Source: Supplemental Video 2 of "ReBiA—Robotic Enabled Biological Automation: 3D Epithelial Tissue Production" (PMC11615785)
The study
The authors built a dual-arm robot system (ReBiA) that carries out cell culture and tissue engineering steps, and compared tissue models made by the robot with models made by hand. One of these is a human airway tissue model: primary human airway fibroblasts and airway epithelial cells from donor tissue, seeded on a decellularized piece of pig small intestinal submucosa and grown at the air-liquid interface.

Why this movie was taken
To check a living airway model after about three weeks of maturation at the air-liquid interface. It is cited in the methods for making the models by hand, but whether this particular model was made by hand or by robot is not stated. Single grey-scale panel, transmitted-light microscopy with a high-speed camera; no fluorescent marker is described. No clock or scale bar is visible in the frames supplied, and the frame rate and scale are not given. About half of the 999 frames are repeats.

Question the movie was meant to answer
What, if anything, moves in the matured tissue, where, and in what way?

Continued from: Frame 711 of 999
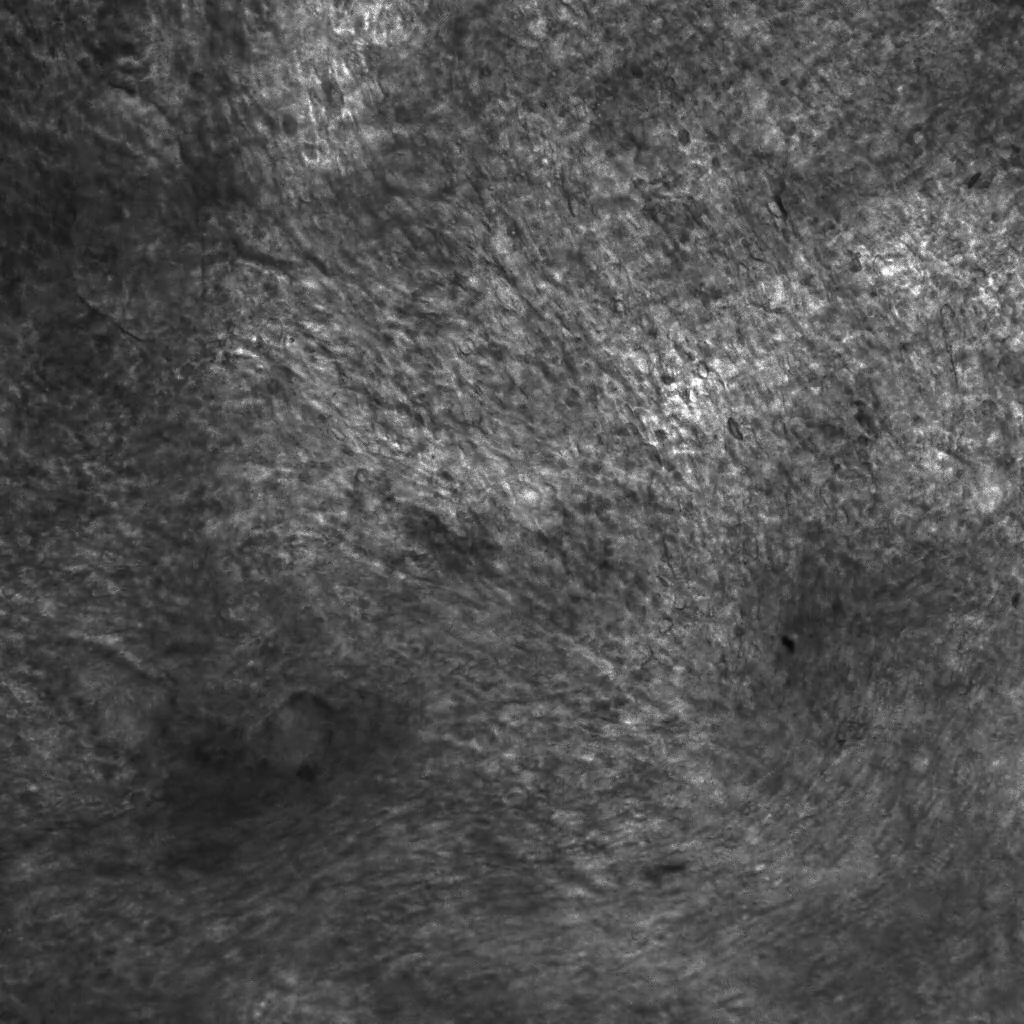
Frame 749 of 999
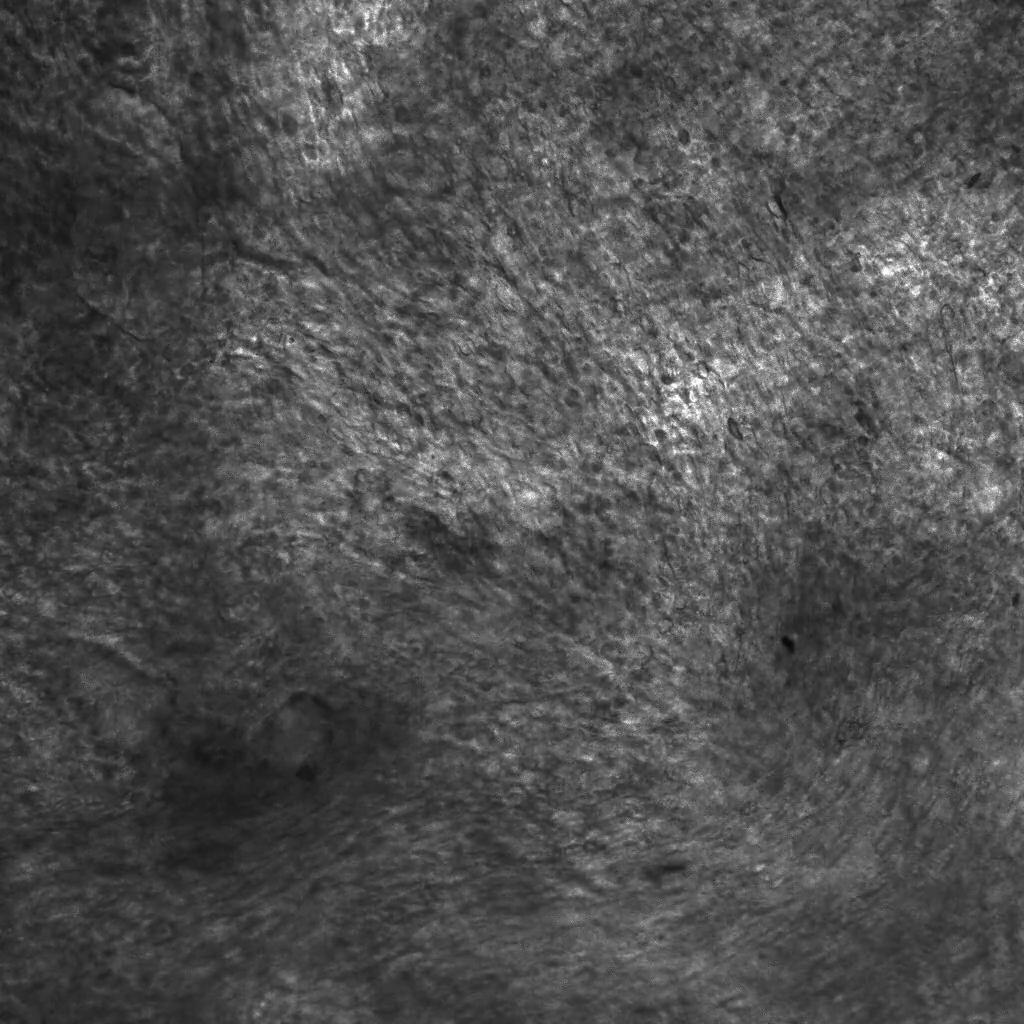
The airway epithelium passes through about one full beat. The fine grain between the bright middle patch and the hairpin fibre changes and comes back, as cilia would in a power stroke and a recovery stroke, and the ragged dark body in the striped patch swings and returns. The cell-sized spots, the lens-shaped body and the fibre keep their outlines and positions.

Secretory cells are the other candidates for fast activity here. In airway cells, mucin granules about a micrometre across are released over hundreds of milliseconds (PMC3776272), which could leave a lasting local change in contrast. None appears in this stretch. Single granules could easily be lost in this thick tissue, so secretion is undetected, not excluded. The earlier strand beside the dark body could be mucus, but nothing here identifies it.

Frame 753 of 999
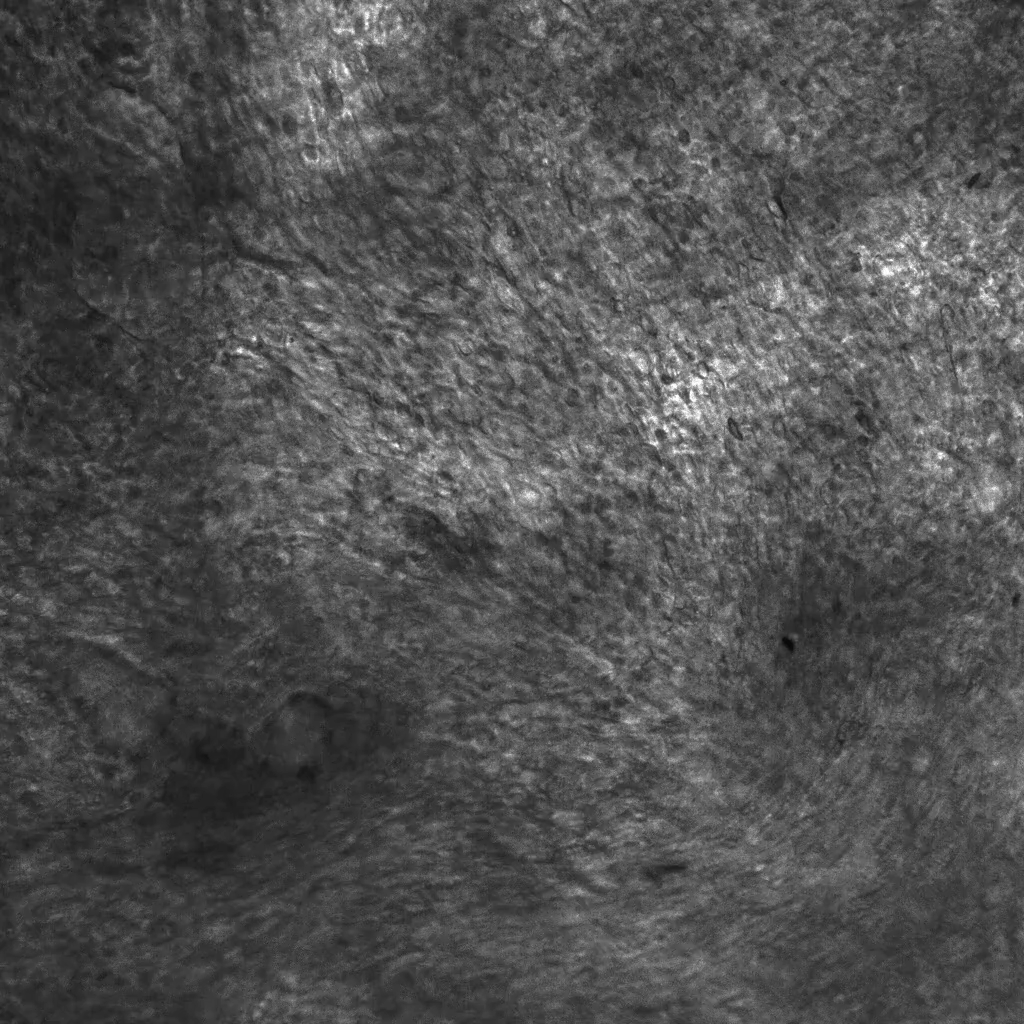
The airway tissue did not visibly change over this very short interval, about a tenth of a beat. The cell-sized spots in the bright middle patch, the lens-shaped body, the hairpin fibre and the settled dark body in the striped patch keep their outlines and positions.

The grain becomes abruptly crisper over the whole field at once, including the streaked matrix and the dark fold. Cilia beating out of step in separate cells would not sharpen a whole sheet together, so this is a compression step and not a change in the tissue. It does not weaken the case for beating, because the rhythm lies in fixed spots and repeats many times without such a step.

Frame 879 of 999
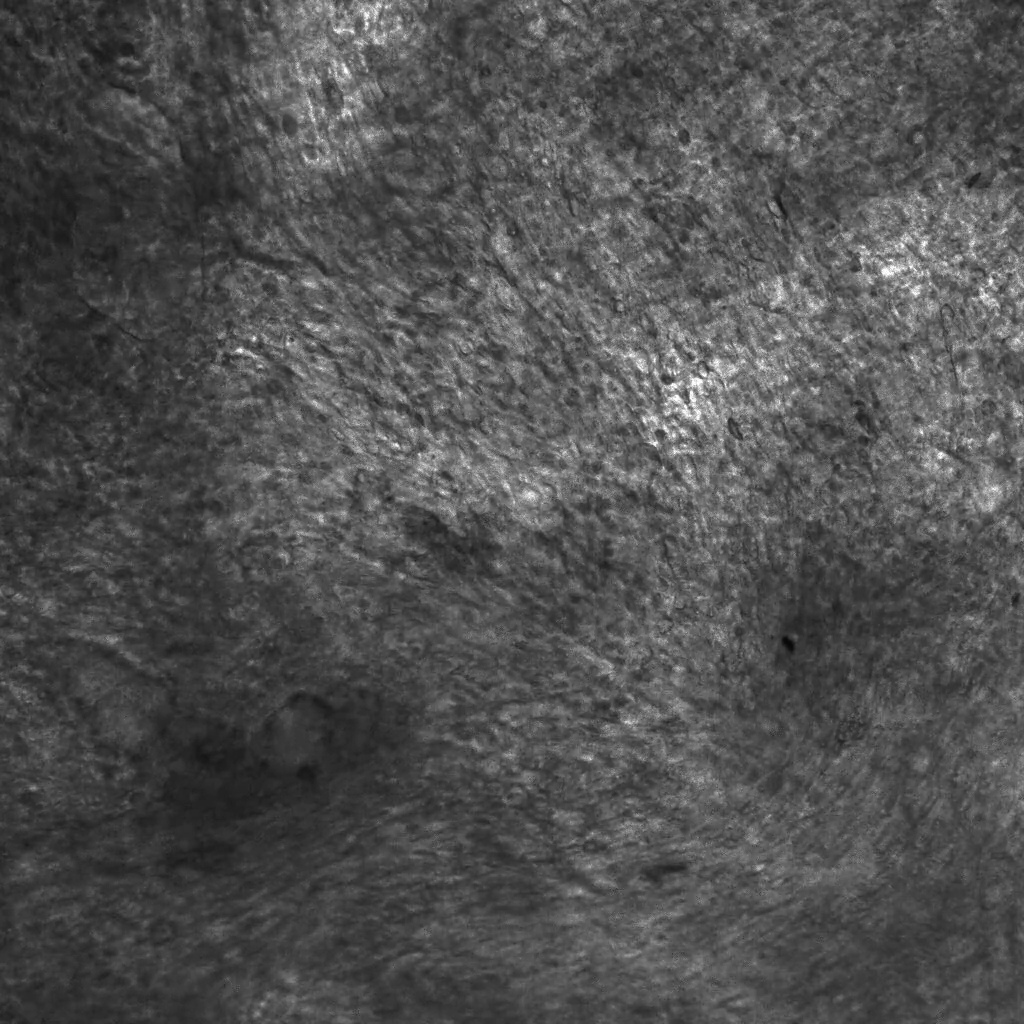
The airway epithelium beats on through about three cycles at an unchanged rate and strength, so its cilia show no sign of tiring or stopping. The strongest spots remain in the same places. The cell-sized dark spots, the lens-shaped body beside the middle patch, the hairpin fibre and the other dark bodies do not move.

In the striped patch the ragged dark body rocks with larger, plainer swings toward the end of this stretch, while its resting place changes little. It may have come loose enough to follow each stroke better, or the cilia beside it may now be pushing in step; the movie does not separate these. Elsewhere the sheet is still because cilia push on the fluid above while their basal bodies stay anchored in the cell cortex. No lasting local change marks mucus release.

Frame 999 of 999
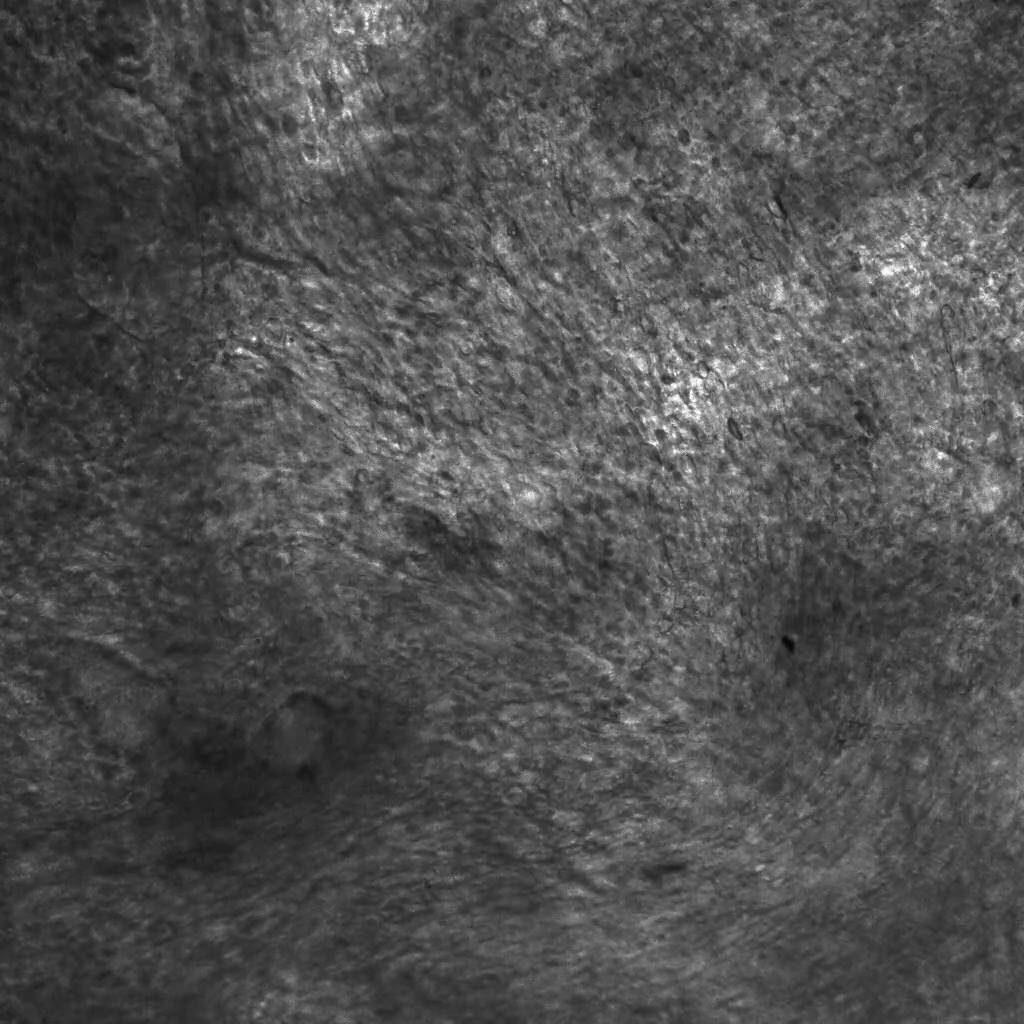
The airway epithelium is still beating when the recording ends, after about three more cycles. Roughly 26 beats have passed since the first frame. The same fixed spots lead throughout, and each kept much the same rate early and late, as anchored multiciliated cells would. The lens-shaped body, the cell-sized dark spots, the hairpin fibre and the other dark bodies keep their positions.

The ragged dark body in the striped patch still rocks with the beat and has not gone back to its starting place; its thin strand remains in view. Loose or weakly tethered material therefore seems to yield to the cilia while the sheet does not. This is the only lasting movement seen, and it is too small to count as mucus clearance.

The bright patches are where beating is easiest to see, which need not be where most ciliated cells are, because dim areas may simply be thicker. Beads on the surface and a known frame rate would show whether this beating moves mucus, and how fast the cilia beat.

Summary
The model rebuilds an airway wall: epithelium on decellularized pig submucosa, with fibroblasts on the connective-tissue side. In other air-liquid interface cultures, about three weeks of exposure to air yields secretory cells, which release mucus, and multiciliated cells, whose dynein-driven cilia sweep it along while their basal bodies stay anchored in still cells.

From frame 1 to frame 999 the sheet itself stays in place, but its surface beats. Fixed spots smaller than a cell brighten and darken about once every 37–40 frames, roughly 26 cycles in all, at steady strength to the end. Beating cilia are by far the likeliest cause, although no single cilium is resolved. The fold shows no clear rhythm, perhaps only because it is so dim. In the striped patch beside the dim margin, a ragged dark body rocks with the beat, and between about frames 460 and 640 it also shifts slightly toward that margin, bringing a thin strand into view. It does not go back. Abrupt sharpening at frames 251, 501 and 751 affects everything at once and is a compression effect.

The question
The movie answers what moves, where and how, but not whether mucus is cleared. The fine surface flicker has a preferred rate, which noise lacks. Its strongest spots stay the same throughout, and equally bright tissue differs about threefold in strength. The sheet does not shake at that rate and does not pulse as a whole, so vibration and lamp flicker are poor explanations. In about four-fifths of small tissue areas the beat stands at least twofold above background; that is not a ciliated fraction, since dim tissue hides it. Similar models with primary cells had beating cilia over at least 60% of the surface, at about 10–12 beats per second (PMC7187987). Taken at 100 distinct images per second, as in that study, this rhythm would be about five beats per second, but the frame rate here is not given, so that is a guess. No travelling wave was found, though weak contrast could hide one. The hairpin fibre, the lens-shaped body and the other dark bodies do not move, and mucus cannot be identified.

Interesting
1. Neighbouring spots beat at similar rates and distant ones differ, each keeping its rate over the movie. The strongest spots range from about 25 to 52 frames per beat. This fits many separate ciliated cells, loosely coupled through fluid or neighbours; I am fairly confident of the pattern, not the coupling. Higher magnification at a known frame rate, with mucus thinned or thickened, would test it.

2. The rocking dark body swings by less than a tenth of its width each beat, then creeps by a similar amount over several beats. Cilia probably push it against a tether of mucus or matrix, but a contracting or tilting cell would look alike. Stopping the cilia, or staining for MUC5AC and for dead cells, would separate these.

3. Several dark bodies never move although tissue near them beats. They may be stuck in mucus or lie below the surface, so their stillness does not show that clearance has failed. Focal stacks would give their depth, and added beads would measure transport.

4. A rounded, pale structure with a darker rim persists within the dark fold. It could be a mucus-filled cyst, a remnant of submucosa or a trapped bubble; I have low confidence in any. Optical sections stained for E-cadherin and acetylated tubulin would show whether ciliated epithelium lines it.

